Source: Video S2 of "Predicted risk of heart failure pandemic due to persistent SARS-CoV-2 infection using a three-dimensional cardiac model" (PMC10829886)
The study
The authors build three-dimensional cardiac microtissues from human iPS cells (line 201B6), containing cardiomyocytes, vascular endothelial cells and vascular mural cells. They culture them on a rocker with or without SARS-CoV-2 and test how added low-oxygen stress affects them.

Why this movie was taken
It shows living, pulsating microtissue without virus (MOCK, the control) before and after hypoxia-reperfusion: 18 h below 0.1% oxygen, then 48 h at normal oxygen. The images look like transmitted light with no fluorescent marker, so brown and dark tones are not a reporter. The frames shown have one view between black side bars; the first and last show different fields, so before and after clips probably follow one another. No clock or scale bar is visible in them; frame interval and playback speed are not given.

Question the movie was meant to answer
Does the beating of uninfected tissue, in rate or strength of contraction, differ before and after hypoxia-reperfusion?

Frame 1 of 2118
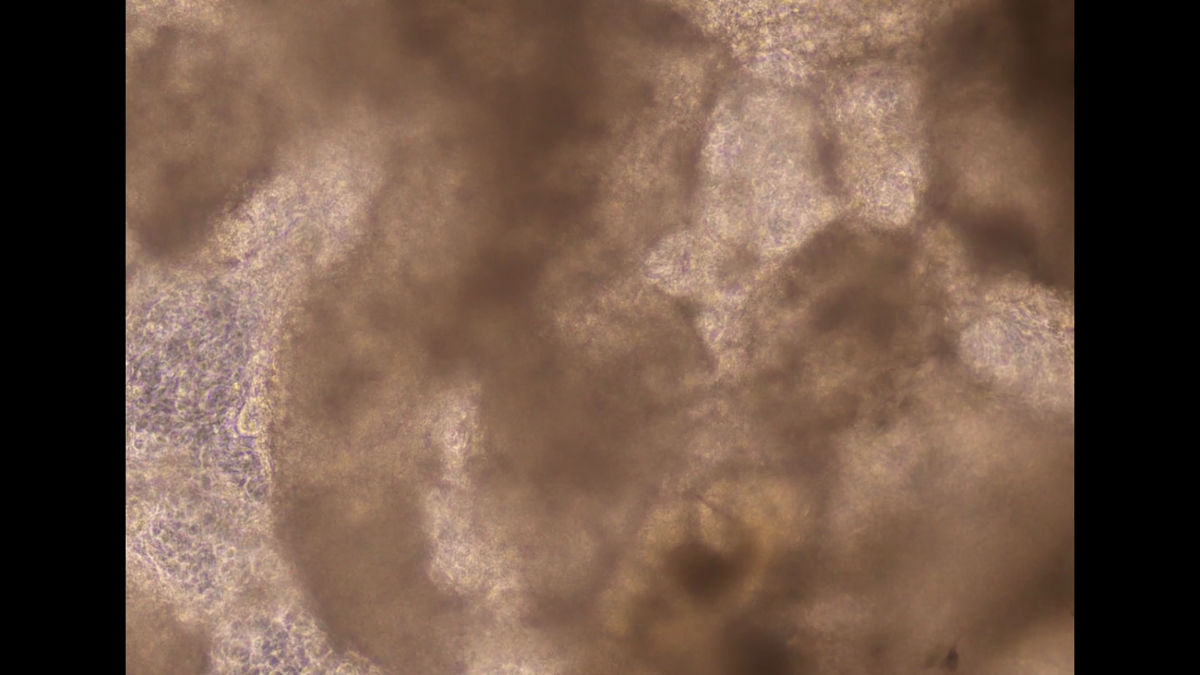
Human iPS-derived cardiomyocytes, vascular endothelial cells and mural cells have built a thick, uneven cardiac microtissue. With no fluorescent label, light transmission mainly reports thickness: dense folds and mounds hide their cells, while thinner sheets between them let light through and resolve, beside one curved fold, into a tightly packed mosaic of cells. Shape alone does not tell which of the three types each cell is.

In such tissue, cardiomyocytes generally fire spontaneously and pass the action potential on through gap junctions. Calcium entry triggers further release from the sarcoplasmic reticulum, myosin pulls on actin, and calcium reuptake allows relaxation. Mural and endothelial cells do not drive the beat, but probably give support and paracrine signals. Each contraction should tug the thin sheets and the borders of the thick folds.

The experiment asks whether this uninfected tissue keeps its rate and force after 18 h of severe hypoxia, which starves ATP-dependent contraction and calcium pumping, and 48 h of reoxygenation, which can add oxidative and calcium injury.

This opening view is probably the pre-hypoxia state. The tissue is continuous, with thin sheets bridging dense masses and no obvious widespread detachment, but one frame cannot show whether it is contracted, relaxed or beating.

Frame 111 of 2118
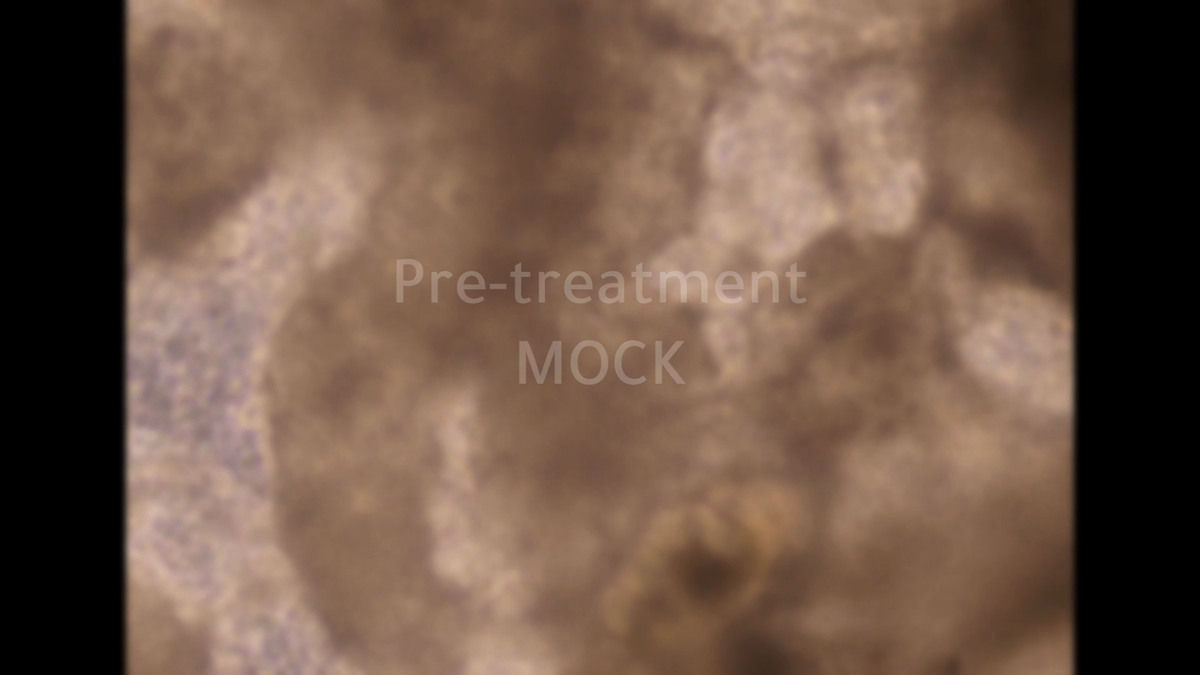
The uninfected tissue is at its baseline: the caption "Pre-treatment MOCK" identifies it as the virus-free control, presumably before the 18 h of hypoxia. The cardiomyocytes here should therefore still be drawing on an oxygen supply adequate for ATP-driven cross-bridge cycling and calcium reuptake, although oxygen may already be lower deep in the thick folds, where it must diffuse through many cell layers.

For most of the interval the folds, mounds and thin bridging sheets hold their resting arrangement. Near the end the tissue probably begins to contract: the cell mosaic beside the curved fold changes first, from about frame 93, the fold's border follows, and the dense mound has only just started to move by the last frame. The caption's blur hides cell texture, so this onset is tentative. If it is real, one part of the tissue stirs ahead of the rest, as it would when cardiomyocytes near the mosaic fire before those around the mound. A beat should carry the mound further and then let it return.

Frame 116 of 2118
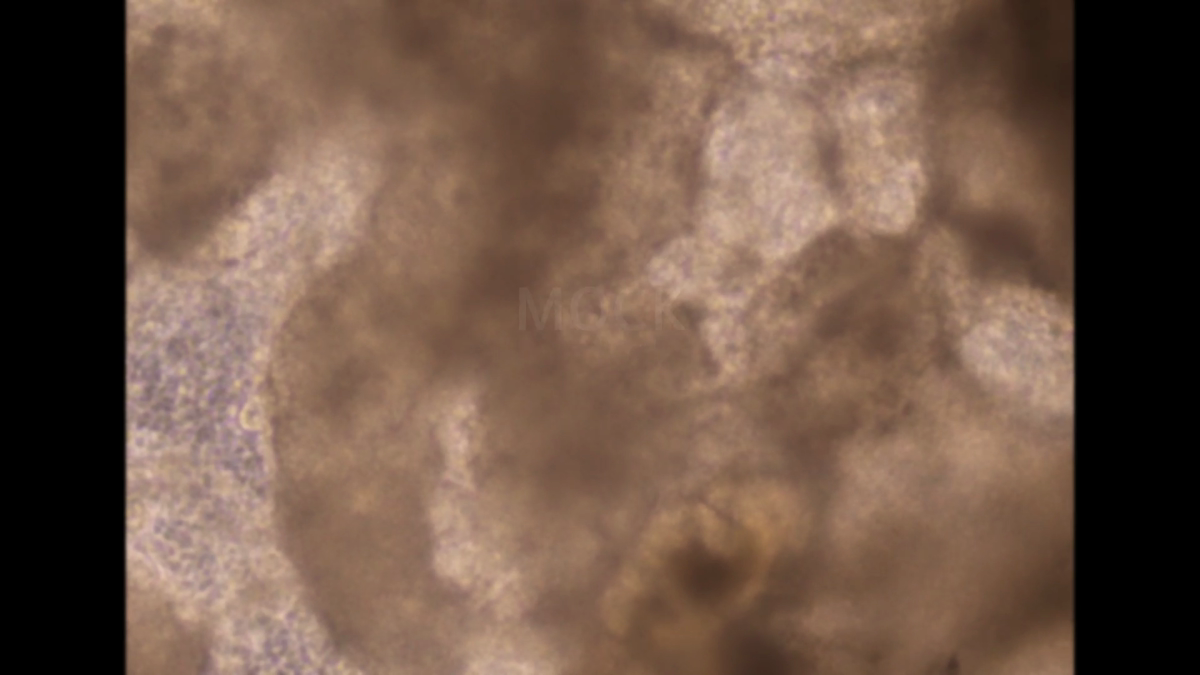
The uninfected tissue contracts here, reaching or nearly reaching its peak as the caption fades. Within a few frames the mound's lower features are carried about 1% of the field's width away from the thin sheet above, and its shading draws into an oblique dark band. The sheet is pulled after it by about a third as much, while the translucent gap inside the curved fold shifts the opposite way. Clearing blur would sharpen edges without moving landmarks in opposing directions, so this is tissue shortening and not an effect of the caption.

In such tissue, an action potential opens calcium channels, calcium release from the sarcoplasmic reticulum follows, and cross-bridges pull. Movement across both thick masses and thin sheets suggests that many cardiomyocytes join one beat, with mural cells, endothelial cells and matrix carried along. The deformation is only slightly smaller at the end of the interval, so release has barely begun and neither rate nor relaxation can be judged yet.

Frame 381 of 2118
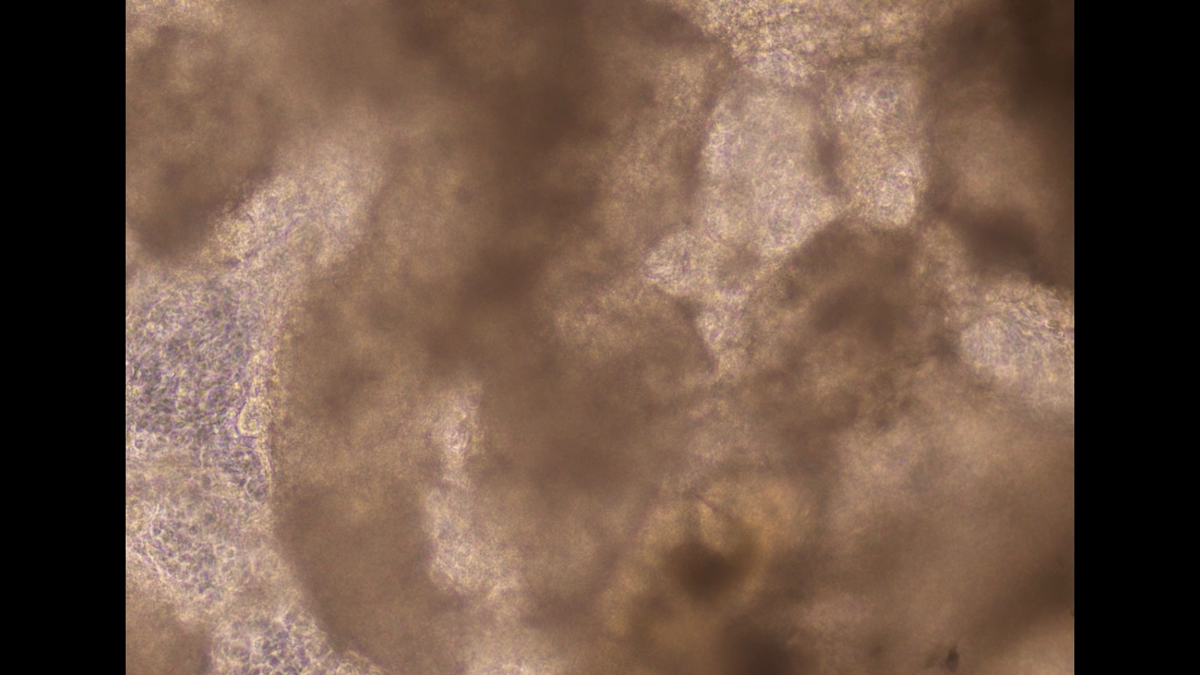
The uninfected tissue relaxes and then rests. The mound's lower features, still displaced at the start, have made about two thirds of their return by frame 121 and most of it by 125, with a small remainder fading over the next dozen or so frames. The thin sheet and the translucent gap return with them, and afterwards the cell mosaic, the fold's border and the sheets around the mound hold still to the end.

This is the end of one whole twitch: calcium is presumably pumped back, cross-bridges let go, and matrix and passive cells recoil to the same resting shape. The slow last part may reflect late calcium removal or viscous tissue. Complete return argues against contracture, which would leave the thin sheets drawn inward.

The rest that follows spans more than 200 frames without another beat, many times longer than the twitch itself. The cardiomyocytes are therefore probably in a long diastolic pause, drifting slowly toward the next firing threshold. One beat does not yet give a rate.

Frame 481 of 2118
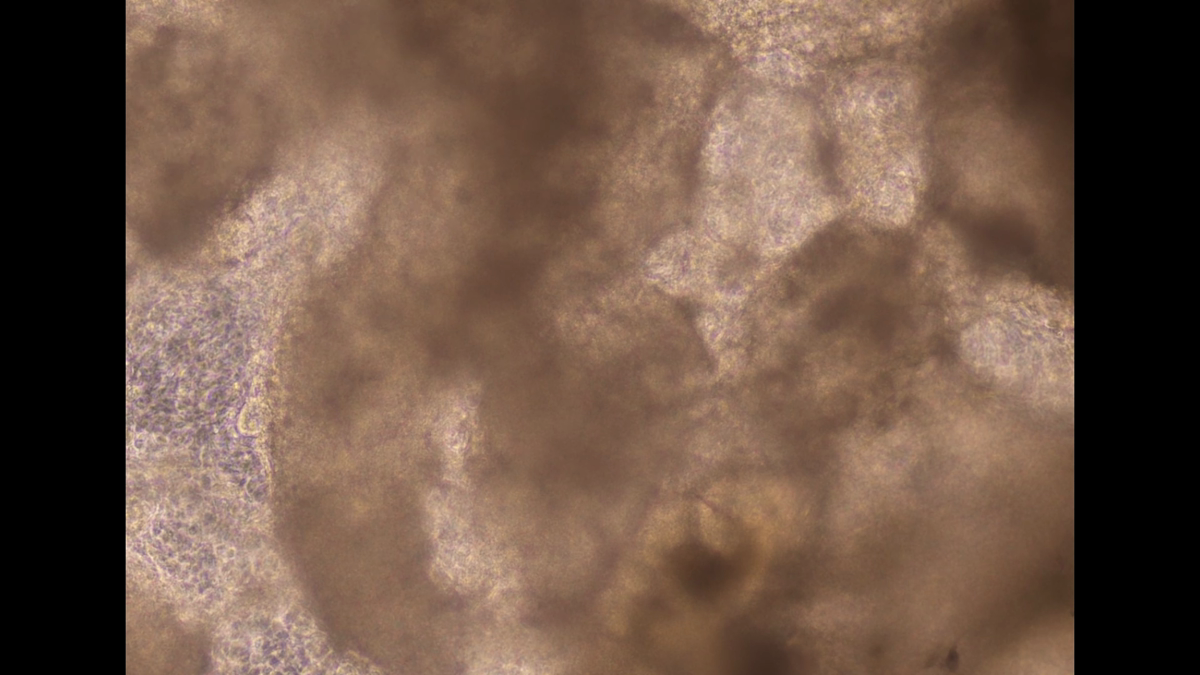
The uninfected tissue stays in its diastolic pause. The translucent gap between the thick masses, the broader thin sheet above it, the mound and the cell mosaic beside the curved fold all keep their places throughout.

With no further beat since the early contraction, this rest has now lasted about 340 frames, against roughly 20 for that twitch. Spontaneous firing is therefore slow at baseline. Pacemaker cells within the tissue probably depolarise slowly, or the many non-firing cells coupled to them hold the membrane near its resting voltage. The unchanged resting positions again argue against progressive contracture or loss of attachment, but stillness says nothing about calcium cycling or about readiness to fire. A rate needs the next beat.

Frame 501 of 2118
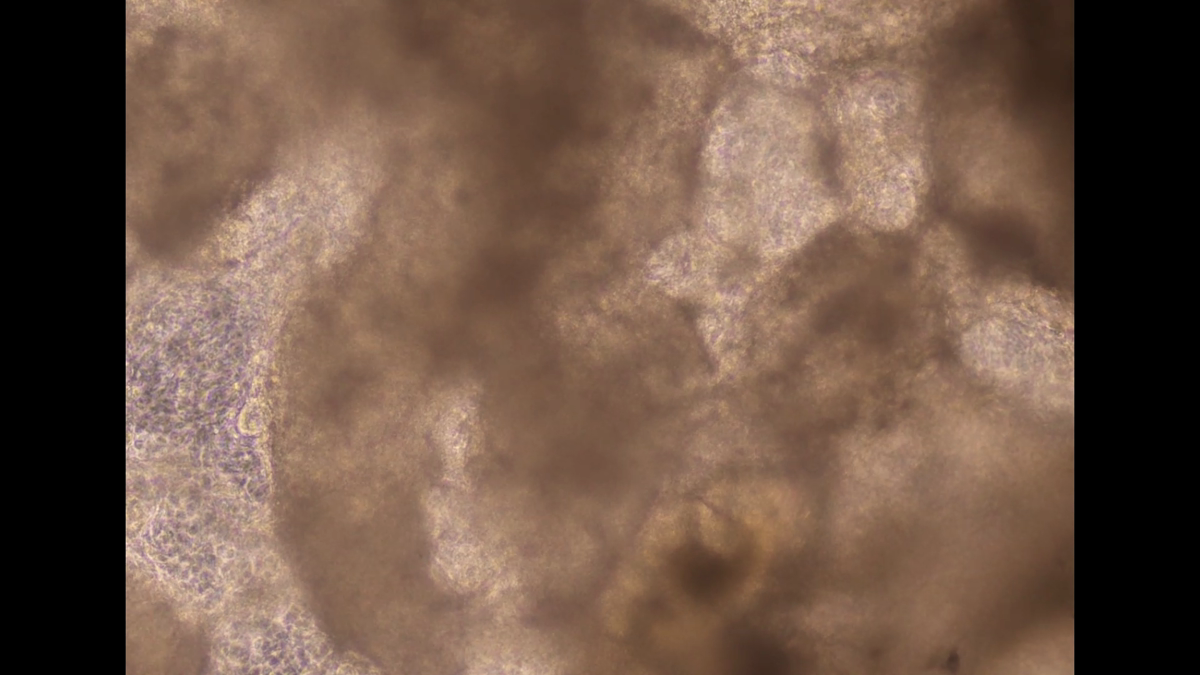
The uninfected tissue beats again, and the contraction spreads over nearly the whole field. It starts just after the interval opens, peaks about frame 493 and is mostly released by the end. The mound moves furthest, its lower features carried about 1% of the field's width away from the thin sheet above, with the sheet and its rounded lobe drawn after it by about half as much. The curved fold's border and its cell mosaic move less, and, with the translucent gap, in the opposite sense. A stage shift would have moved everything together.

The regions start within a few frames of one another, which fits an action potential passed quickly through gap junctions, though tissue pulled by its neighbours would also move almost at once. Larger travel in the mound may mean more cardiomyocytes, or simply softer attachments there. Some 380 frames separate this peak from the previous one, while the tissue is shortened for only about 14 at half height, so baseline cardiomyocytes spend most of each cycle relaxed.

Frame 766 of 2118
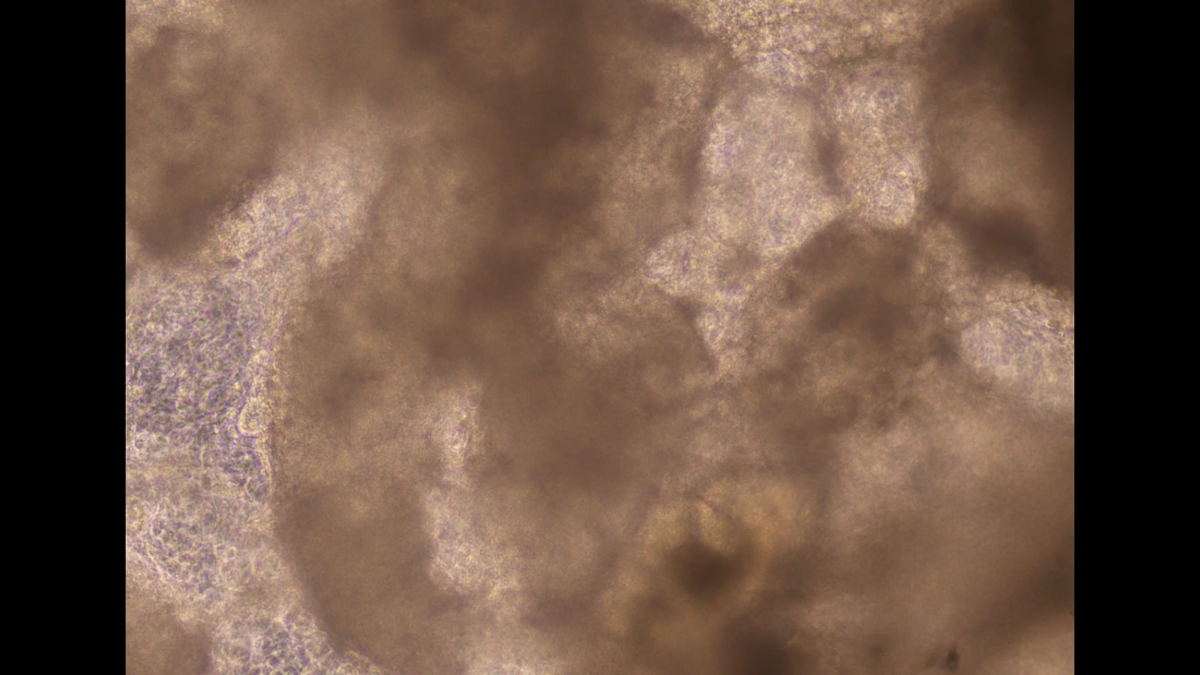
The uninfected tissue completes its relaxation and then rests. The mound, the sheet above it with its rounded lobe, the curved fold and the gap inside it are nearly back by frame 505. A small remainder takes a few dozen frames more to fade. The mound's small dark features are then distinct again and all landmarks hold to the end, with no second beat in the interval.

The early part of the return is fast, as expected when calcium is pumped back into the sarcoplasmic reticulum and cross-bridges detach. The slow tail may come from viscous matrix and passive mural and endothelial cells, or from late calcium removal by the cell membrane; the movie cannot separate these.

Return to the same resting shape argues against contracture. The rest now exceeds 200 frames again, so the long pause seen before the last beat was no accident: slow firing is the habit of this baseline tissue.

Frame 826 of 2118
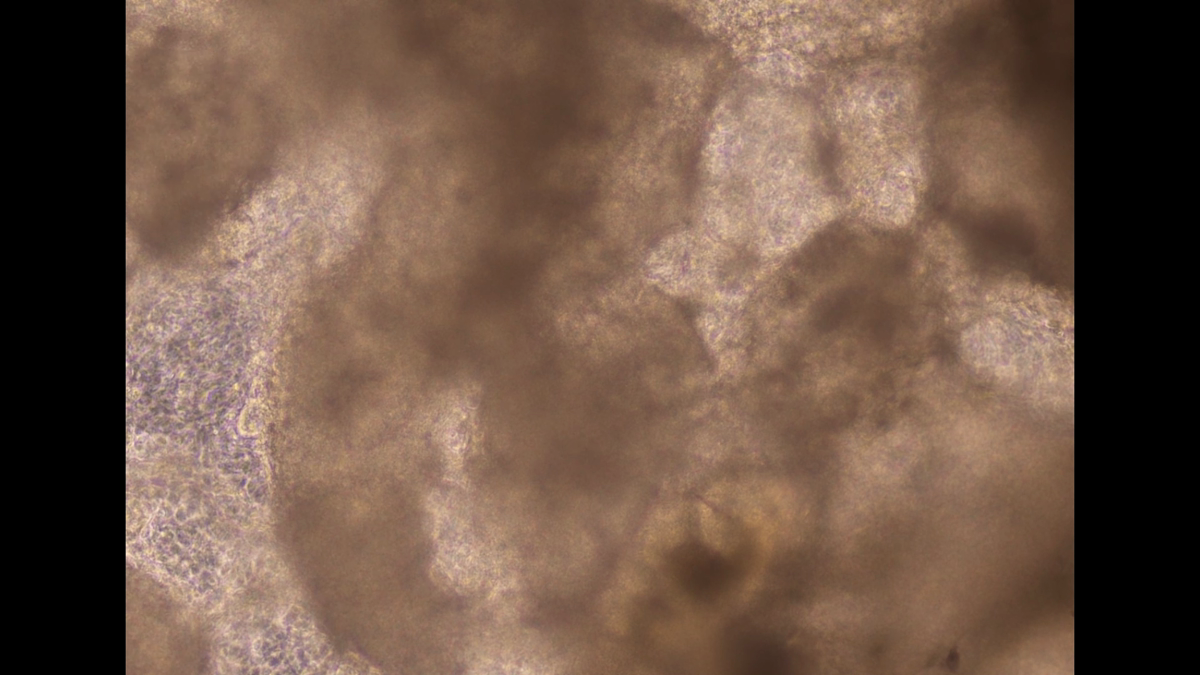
The uninfected tissue begins to move at one place only, the cell mosaic in the thin sheet beside the curved fold. After a long rest, the cells in its lower patch become crisper from about frame 817 and their outer margin sits slightly differently, while the upper mosaic turns softer and streaked. The fold's border and the gap inside it stir faintly. The mound and its adjoining sheet remain at rest to the end, so neither refocusing nor stage drift explains this.

Opposite focus changes in neighbouring patches suggest that the sheet tilts or buckles as cardiomyocytes within it, or just outside the view, shorten and pull on their attachments. In the previous beat the mosaic and the mound moved almost together; here the mosaic starts alone. A pacemaker group near the mosaic may have fired first, with excitation slow to reach the mound, or this group may be contracting on its own. Only the mound's response can separate the two, and no release is seen yet.

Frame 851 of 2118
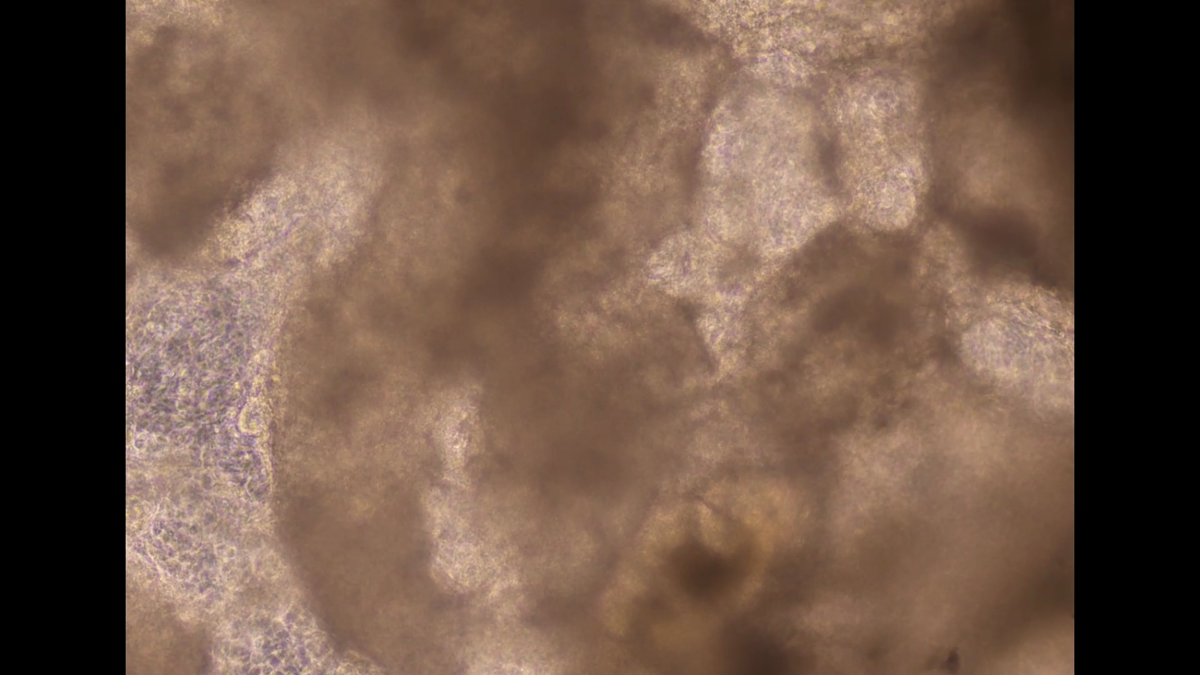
The contraction that began beside the curved fold now involves the whole field, then releases. The fold's border moves early in the interval. The mound starts by frame 829, is carried furthest by about 837 and is nearly back by the end. Its lower features travel about 1% of the field's width, and the sheet's rounded lobe is drawn after them. The mosaic passes from its early tilt into a further displacement during the main beat and is at rest again by the end.

This is one beat with an order to it: mosaic first, then fold, then mound, the last some 12 to 16 frames later. Such a lag is too long to be passive pulling alone through connected tissue. It favours slow or interrupted conduction from cardiomyocytes near the mosaic, or a local group that fired early and a main beat that followed. Gap-junction coupling may be weak between these regions, or cells lying between them may be mostly non-excitable.

Size and shape match the preceding beat, whose peak came 344 frames earlier.

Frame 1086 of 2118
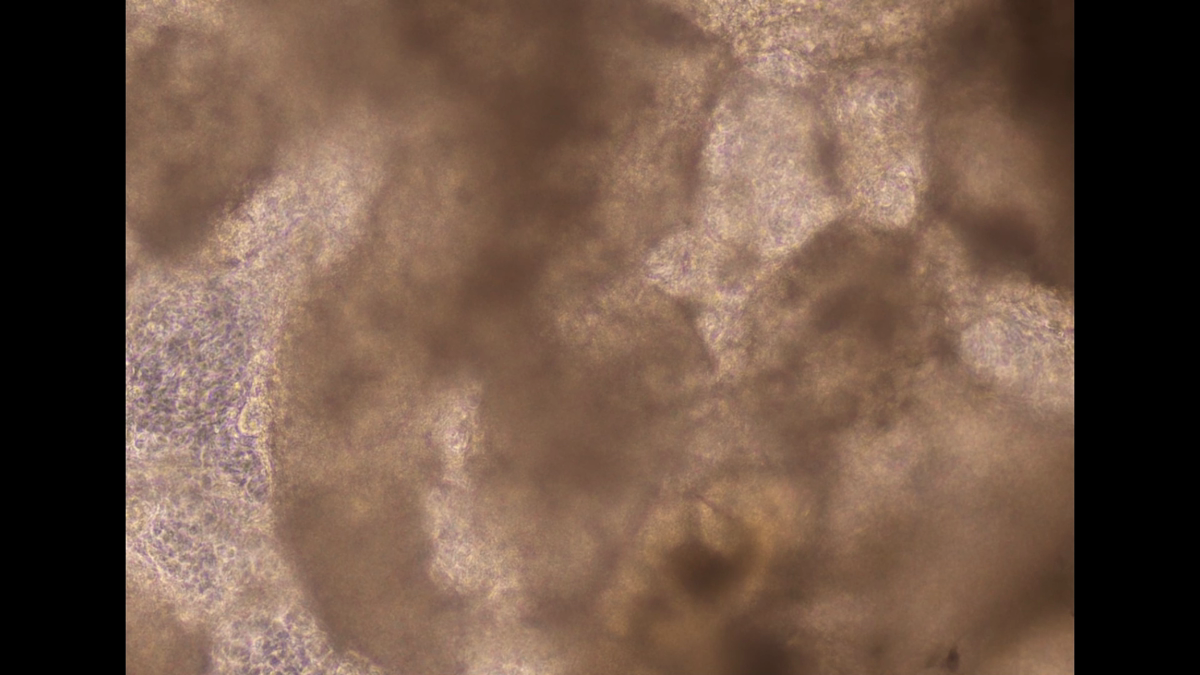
The cardiomyocytes finish relaxing and the tissue then rests for the remainder of the interval. The small displacement left in the mound and in the sheet beside it fades over the first few dozen frames, and the curved fold, its mosaic and the translucent gap keep their places. No further beat occurs.

The slow tail resembles the one after the previous beat and again points to viscous recoil or late calcium removal after the fast phase of relaxation. Return to the same resting shape weakens settling or lasting contracture as explanations.

The pause is now well over 200 frames, far longer than the twitch. During it the pacemaking cells presumably depolarise slowly, helped in other iPS-derived cardiomyocytes by the hyperpolarisation-activated current and by spontaneous calcium release. Baseline tissue is therefore truly quiet for most of the time, at a slow rate, and not merely seen at unlucky moments.

